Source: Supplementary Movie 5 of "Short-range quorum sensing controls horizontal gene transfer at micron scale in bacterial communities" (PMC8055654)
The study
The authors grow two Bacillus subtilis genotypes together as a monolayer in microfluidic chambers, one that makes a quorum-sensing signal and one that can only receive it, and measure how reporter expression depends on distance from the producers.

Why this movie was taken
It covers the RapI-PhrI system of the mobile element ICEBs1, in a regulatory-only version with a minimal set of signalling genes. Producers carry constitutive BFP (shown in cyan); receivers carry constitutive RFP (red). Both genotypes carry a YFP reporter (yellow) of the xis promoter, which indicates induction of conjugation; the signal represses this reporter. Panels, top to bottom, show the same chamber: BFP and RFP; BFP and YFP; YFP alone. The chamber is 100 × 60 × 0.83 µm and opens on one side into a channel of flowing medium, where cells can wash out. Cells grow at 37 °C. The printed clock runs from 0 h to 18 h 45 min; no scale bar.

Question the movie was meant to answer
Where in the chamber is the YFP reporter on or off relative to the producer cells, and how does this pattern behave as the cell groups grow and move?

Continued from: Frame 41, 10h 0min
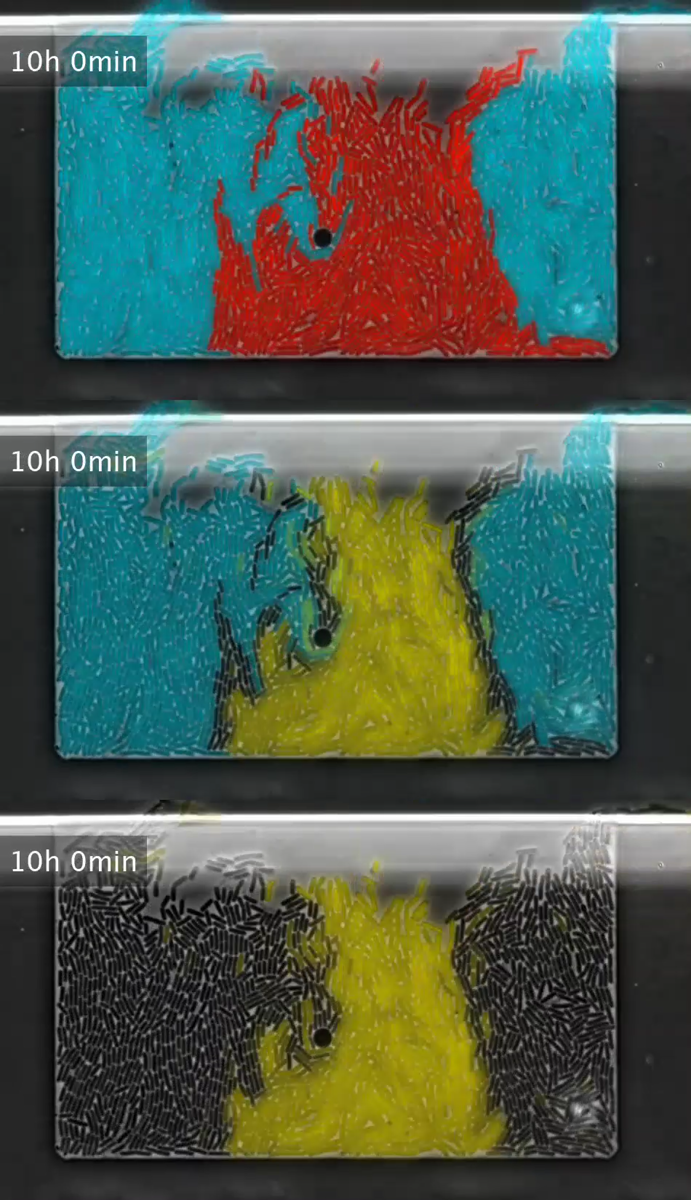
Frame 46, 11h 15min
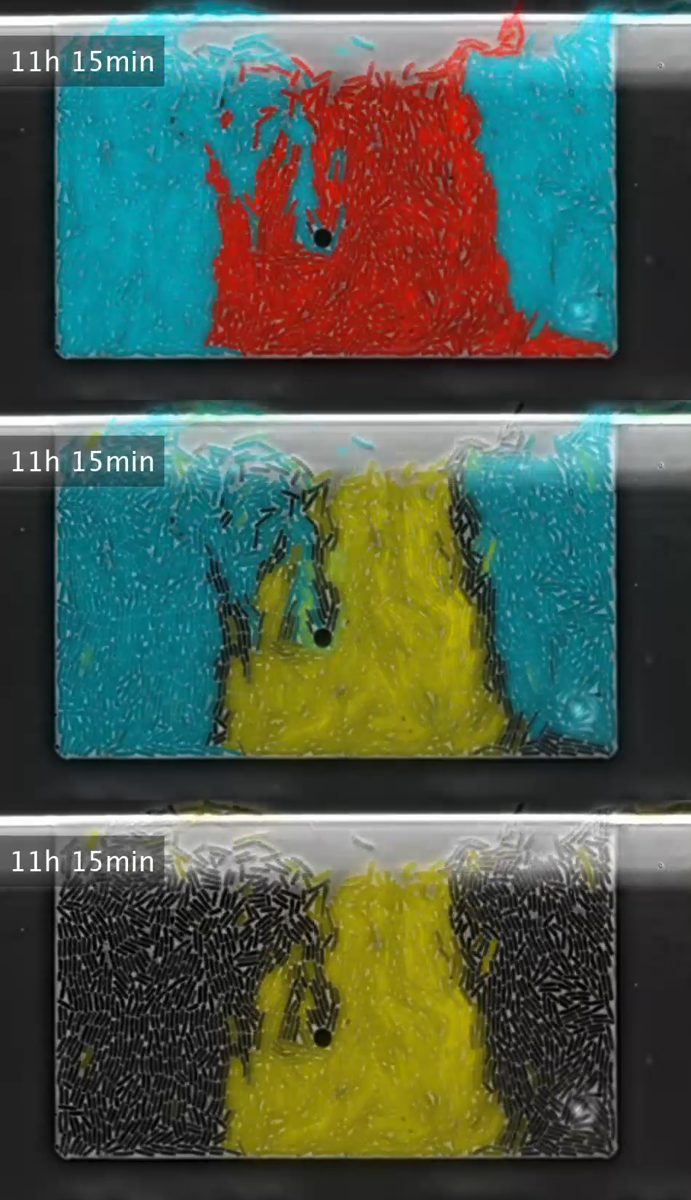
Growth now outpaces washout, so the community refills its mouth over what is probably 1 h 15 min, allowing for the hour rounding. The receiver front closes most of the gap within 45 minutes, then stays near the opening as surplus cells leave. Its cells remain YFP-on, consistent with outward movement of induced cells and little PhrI at the medium edge. The right fringe stays dark along the producer border, locally two or three cells wide, and feeds a receiver strand into the channel. Since cells move outward parallel to this border, a dark lineage can stay within signalling range throughout its transit.

The wedge's YFP-on finger advances several cell lengths behind a dark tip, pinching the producer arm beside the post into a narrow strip. Dark receivers still flank much of this strip, although several of its producers carry YFP, so local repression persists.

Some producers switch on despite good signalling around them. A YFP-positive producer on the right border brightens by roughly a third as it drifts outward past dark receivers, so it makes new YFP rather than only carrying it over. Deep in the left population, far from any receiver, a producer with no detectable YFP at the start reaches about a third of the receiver-interior level. Its neighbours stay dark, which points to cell-to-cell differences rather than a local PhrI shortage.

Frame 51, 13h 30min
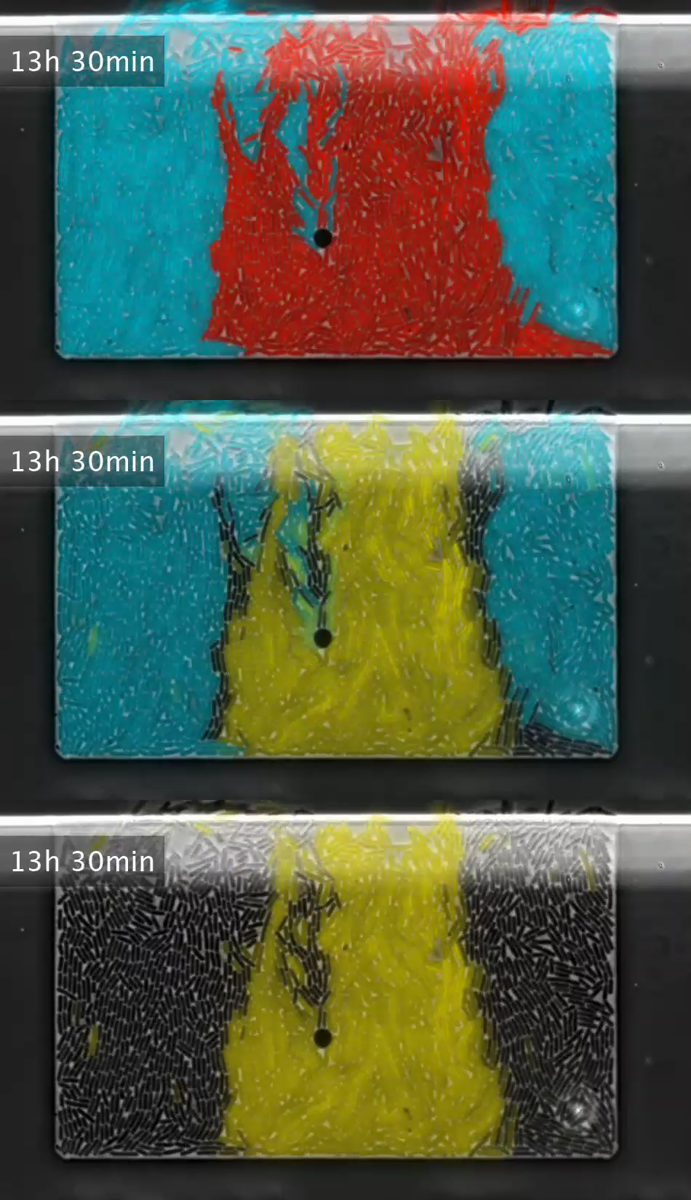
Growth now fills the mouth completely, so cell production and washout come closer to balance over what is probably 1 h 15 min, allowing for the hour rounding. The receiver front reaches the opening and surplus cells spill out, while its interior remains YFP-on. The right border's dark fringe persists to the mouth despite a brief gap in its outermost cells.

The wedge's finger moves fastest: its dark tip is displaced, and YFP-on receivers reach the opening although producers lie on both sides. Since the finger is only a few cells wide and cells double only about every 3–4 h, its YFP probably reflects transport of stable protein faster than dilution, plus weak PhrI supply from the thin producer arm. That arm stretches outward from the post, retaining YFP-positive producers beside a dark receiver file.

The spike facing the large left population also lengthens toward the opening but stays dark. Inside that population, the producer that recently switched on brightens to about half the receiver-interior level and lengthens by about 1 µm, while the producers around it stay dark. Along the back wall, the small wedge of producers already beneath the receivers thickens, yet the YFP-on region above has not visibly receded.

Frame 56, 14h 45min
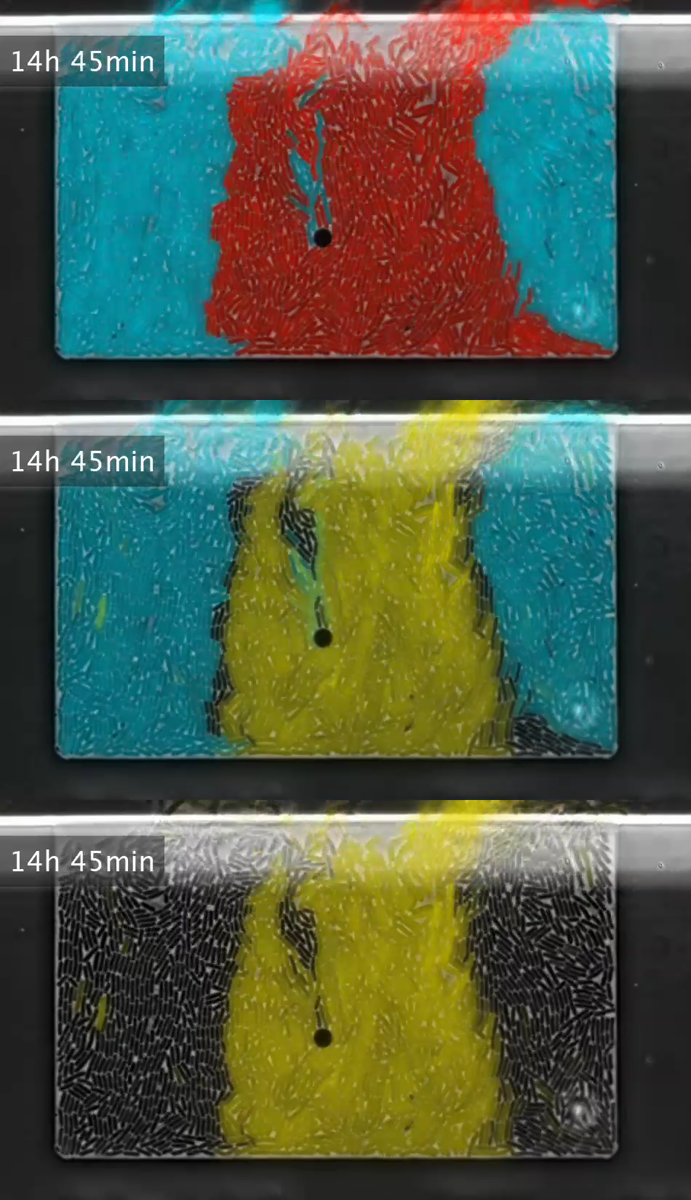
Growth purges the producers that separated the spike from the finger, so receivers rebuild one broad column over what is probably 1 h 15 min, allowing for the hour rounding. Most of this producer pocket leaves within 30 minutes. The surviving dark receivers then form a compact fringe one to three cells wide against the large left population, which suggests that the main producer border sustains repression there.

Producers beside the post shrink to a thin, broken file enclosed by receivers. They carry YFP, and YFP-on receivers touch much of the file, consistent with too few sources amid heavy PhrI uptake. Dark receivers persist mainly outward of it; they may be a repressed lineage carried along that has not yet accumulated YFP. Deep in the left population, far from receivers, the brightest producer keeps gaining YFP, to about two thirds of the receiver-interior level. It is now nearly 6 µm long and has not visibly divided, while its dark neighbours are about 3 µm. Such elongation hints at blocked division; the SOS response to DNA damage activates ICEBs1 independently of RapI (PMC4595007) and also induces a division inhibitor (PMC13396833), so it could turn on a cell surrounded by PhrI.

At the mouth, washout thins the receiver front, and its YFP-on cells leave in a stream toward the right. The right fringe stays dark.

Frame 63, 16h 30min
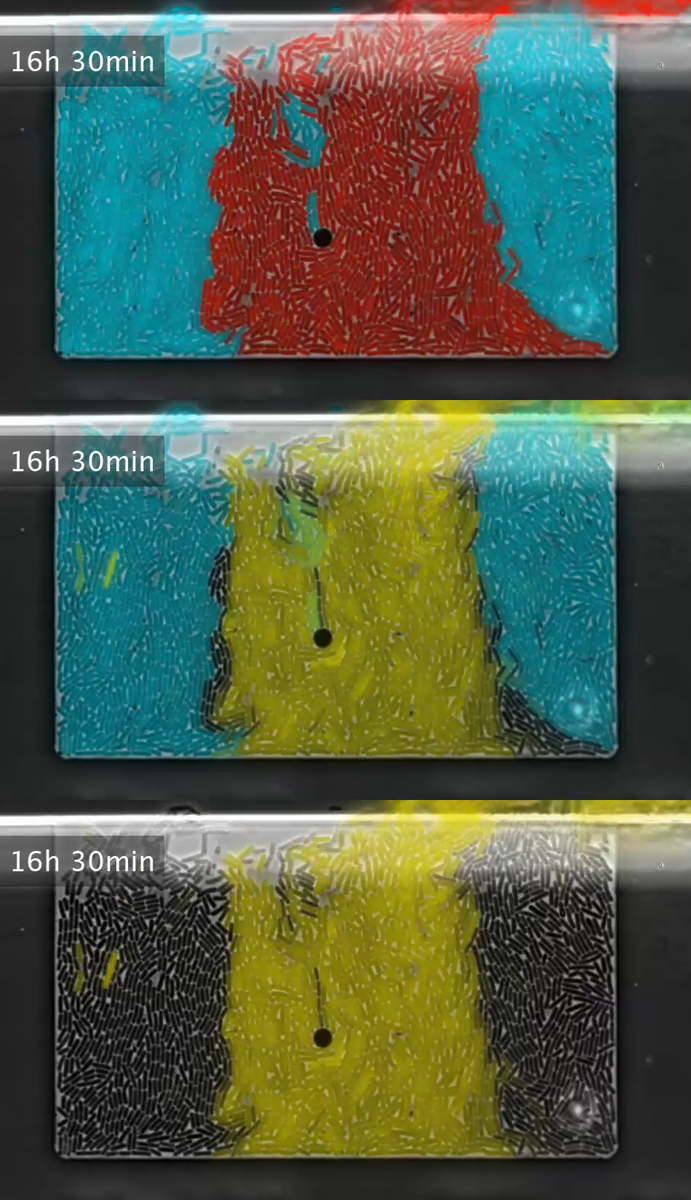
Outward flow and washout leave repression mostly along the two large producer borders over what is probably 1 h 45 min, allowing for the hour rounding. The thin producer file breaks: one part stays at the post, while the rest moves toward the opening as a compact, YFP-positive clump. The enclosed producers brighten, reaching on average nearly nine tenths of the receiver-interior level, so they are probably inducing xis rather than only carrying old YFP. YFP-on receivers touch most of the clump, consistent with too few sources amid heavy PhrI uptake. The dark receivers ahead of it move outward and dwindle to a few, fitting a repressed lineage being exported. One dark file still abuts the YFP-positive producers at the post, so short-range signalling or inherited repression persists there.

At the left mouth, producers loosen and the outermost dark receivers disappear, leaving YFP-on cells at the border; deeper in, the fringe stays dark. The right fringe thins, while its corner tail thickens and remains off, as expected beside many producers.

The bright producer deep on the left moves outward about 8 µm and is now as bright as receiver interiors and about 7 µm long, still without visible division. Its displacement corresponds to a doubling time of roughly 4–5 h in the cells behind it. That pace has slowed only gradually, so loosening at the left mouth probably reflects washout more than a sudden growth arrest.

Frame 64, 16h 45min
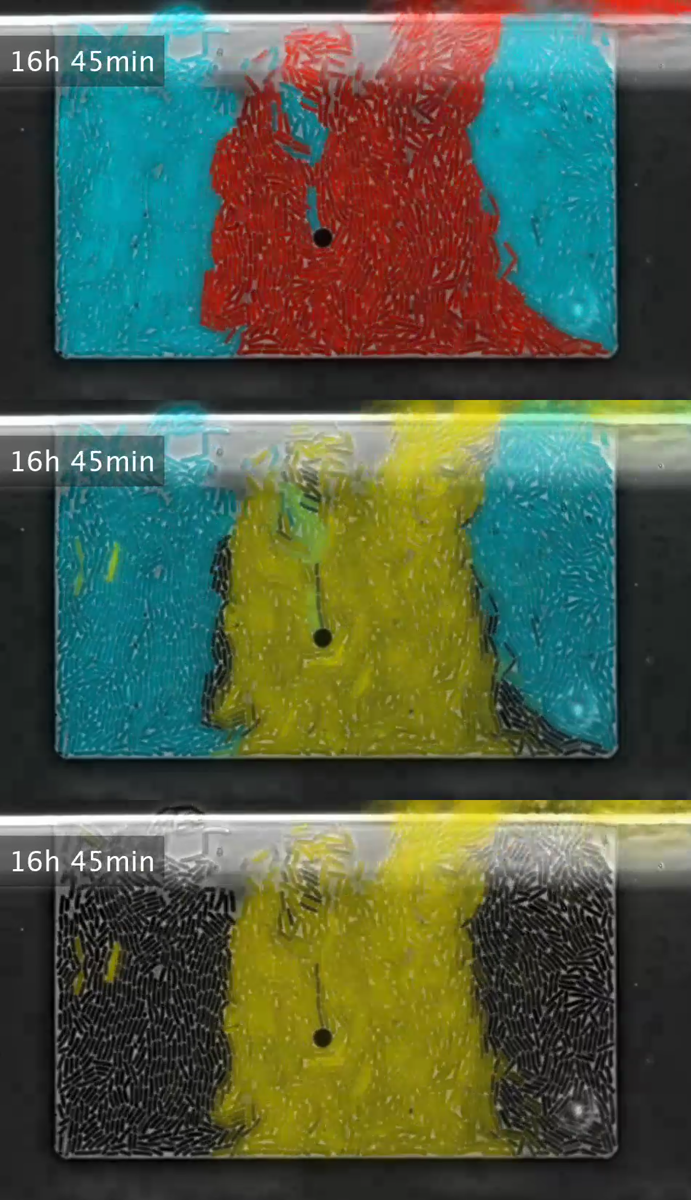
Washout outpaces growth at the mouth over what is probably 15 minutes, while cells deeper in the chamber barely move. Receivers leave in patches: a gap opens beside the left producers and another splits the front, leaving a loose receiver group ahead of the producer clump and a denser stream that still feeds the channel beside the right producers. Flowing medium probably pulls away cells that have lost packed neighbours. The exposed receivers are still mostly YFP-on, but this is too short a time to tell continued induction from stable YFP.

The bright producer deep on the left shifts by only about 1 µm. That is the pace kept over the previous hours, equivalent to a doubling every 4–5 h, so cells there have not abruptly stopped growing. Growth at this rate simply cannot refill in 15 minutes what the flow removes at once.

Both dark fringes, the corner tail and the dark file at the post persist. A few dark receivers also remain beside the YFP-positive clump, so their export has stalled.

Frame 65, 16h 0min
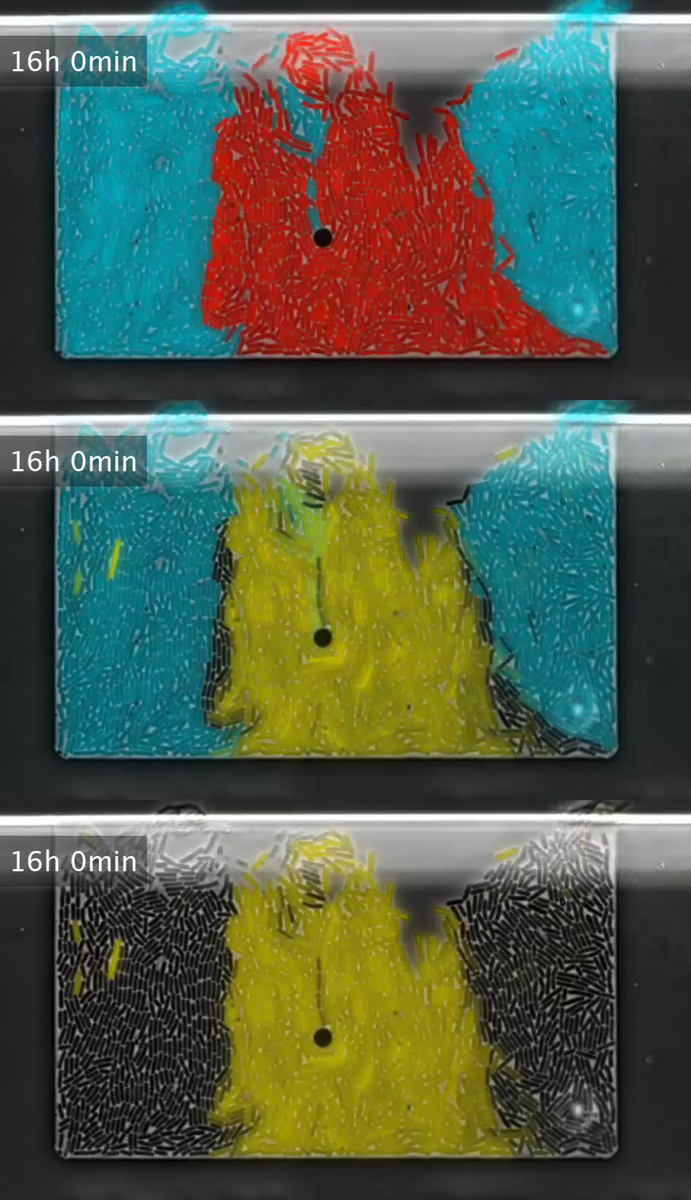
Washout now breaks off a whole block of the community. Over what is probably 15 minutes, since the previous clock likely meant 15h 45min, the receiver stream beside the right producers is lost, opening a gap about 20 µm deep, with a narrow cleft reaching roughly 25 µm into the chamber. Growth could not move cells that far so quickly. Channel flow probably dragged on the trailing stream until its packed cells tore free. The looser receiver group ahead of the producer clump stays, so looseness alone does not decide which cells leave, and my earlier emphasis on lost neighbours was too simple.

Expression does not visibly reset. Receivers around the gap are mostly YFP-on, while a few dark ones cling to the right producers at its edge, and these producers remain dark although they now face medium. Fifteen minutes is probably too short to show a response to altered PhrI. Deeper cells barely move, and both fringes and the corner tail stay dark. The file at the post is still darker than its neighbours but is starting to pale, from about half of their YFP earlier to about 0.7, a slow change unrelated to the new gap.

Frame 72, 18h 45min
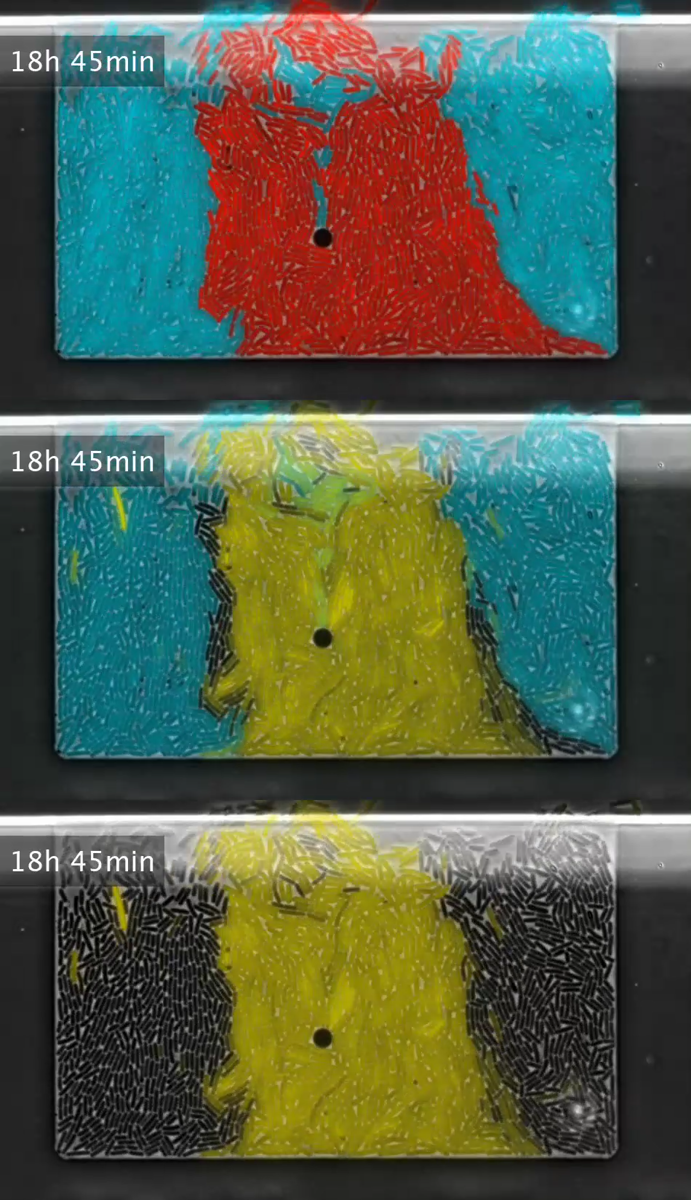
Receivers reseal the gap within about 30 minutes, then keep the mouth nearly full despite intermittent losses, over what is probably 1 h 45 min. The front advances about 9 µm in those 30 minutes, whereas the bright producer deep on the left takes the whole interval to move as far. Packed receivers therefore probably slide into the opened space as well as grow into it.

The dark file beside the post, still alongside the remnant producers, slowly pales to about four fifths of its neighbours' YFP while its base shifts outward. Its cells are probably switching on after prolonged contact with too few sources, so repression here is reversible over hours rather than simply exported. The enclosed producers stay strongly YFP-positive; a few dark cells remain around the outer clump. Bright YFP-on receivers from behind the post pass alongside this group.

Along the large groups, repression largely persists. The left fringe is interrupted near the back, where YFP-on receivers push up to the border, and the right corner tail narrows, with dim cells behind it. Near the right mouth, dark receivers are lost in the final 15 minutes, probably by washout, leaving YFP-on cells against producers.

The bright producer on the left is now brighter than receiver interiors and over 8 µm long, still without visible division, although dark producers surround it.

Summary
*B. subtilis* producers secrete PhrI, which, when imported, is known to block RapI and keep xis off. Receivers carry RapI but make no PhrI, so their YFP reports too little signal. At 0 h the chamber was already patterned: producers were dark, receiver interiors were on, and a dark fringe one to a few receivers wide lined most producer borders.

Growth then rebuilt the landscape, slowly: outflow matched doubling times of about 2–4 h in receivers, 3–7 h in the left producers and 4–11 h in the right ones. By 6 h dark receivers had spread beside the post and in the back-wall wedge. Between about 7 and 9 h producers broke up the left receiver column, whose YFP-on cells mostly washed out. The mouth eroded at printed 10h 45min and refilled by 13h 30min. By 14h 45min receivers formed one broad YFP-on column enclosing a thin file of YFP-positive producers. Washout tore off a block near printed 16h 0min, and the gap then resealed. At 18h 45min dark fringes, now interrupted, still marked both large borders. (The printed hour runs ahead at :30 and :45; the movie spans about 17 h 45 min.)

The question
YFP is off in most receivers touching a large producer group and reaches half its interior level about 2.5–4.5 µm away; producers are mostly off. This pattern re-forms or persists along moving borders, as 0h 0min, 6h 0min, 10h 45min and 14h 45min show. In the study's companion movie of the non-absorbed ComQXP signal, the response falls to half only some 40–45 µm from producers, which fits uptake of PhrI keeping its range short. Proximity alone is not enough: receivers around the thin producer file are largely on at 14h 45min and 18h 45min, and parts of both large borders are on at the end. The movie answers clearly where the reporter is on or off, but only partly how the pattern is maintained, because ongoing signalling, stable YFP and transport of cells are confounded.

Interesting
First, producers enclosed by receivers carry YFP, brighten over hours and often fail to repress neighbours, although some early small groups did repress theirs. Receiver uptake may deplete PhrI, so source size would matter; in the companion donor–recipient movie, too, some thin donor strands light up while the large donor group stays dark. I am moderately sure. Test: vary producer group size and use receivers lacking Opp, with growth controls.

Second, single producers switch on among dark ones. One deep on the left rose from undetectable (about 10h 15min) to above receiver level by the end, while lengthening to over 8 µm without visible division. Local PhrI shortage and inherited YFP are therefore unlikely. DNA damage is a candidate, since RecA activates ICEBs1 without RapI (PMC4595007) and the SOS response delays division; noisy RapI or a mutant are others. The observation is firm, the cause unknown. Test: add an SOS reporter, compare recA mutants, and sequence recovered cells.

Third, switching lags behind position. Dark files travelled outward staying dark, and YFP-on receivers reached producer borders staying on. Slow growth and stable YFP explain much of this, since 45 minutes dilutes YFP by only 10–20%. The dark file at the post did turn on gradually over the last hours, so repression is probably reversible rather than fixed memory. Test: use a destabilised reporter, track lineages, and switch PhrI supply abruptly in the medium.

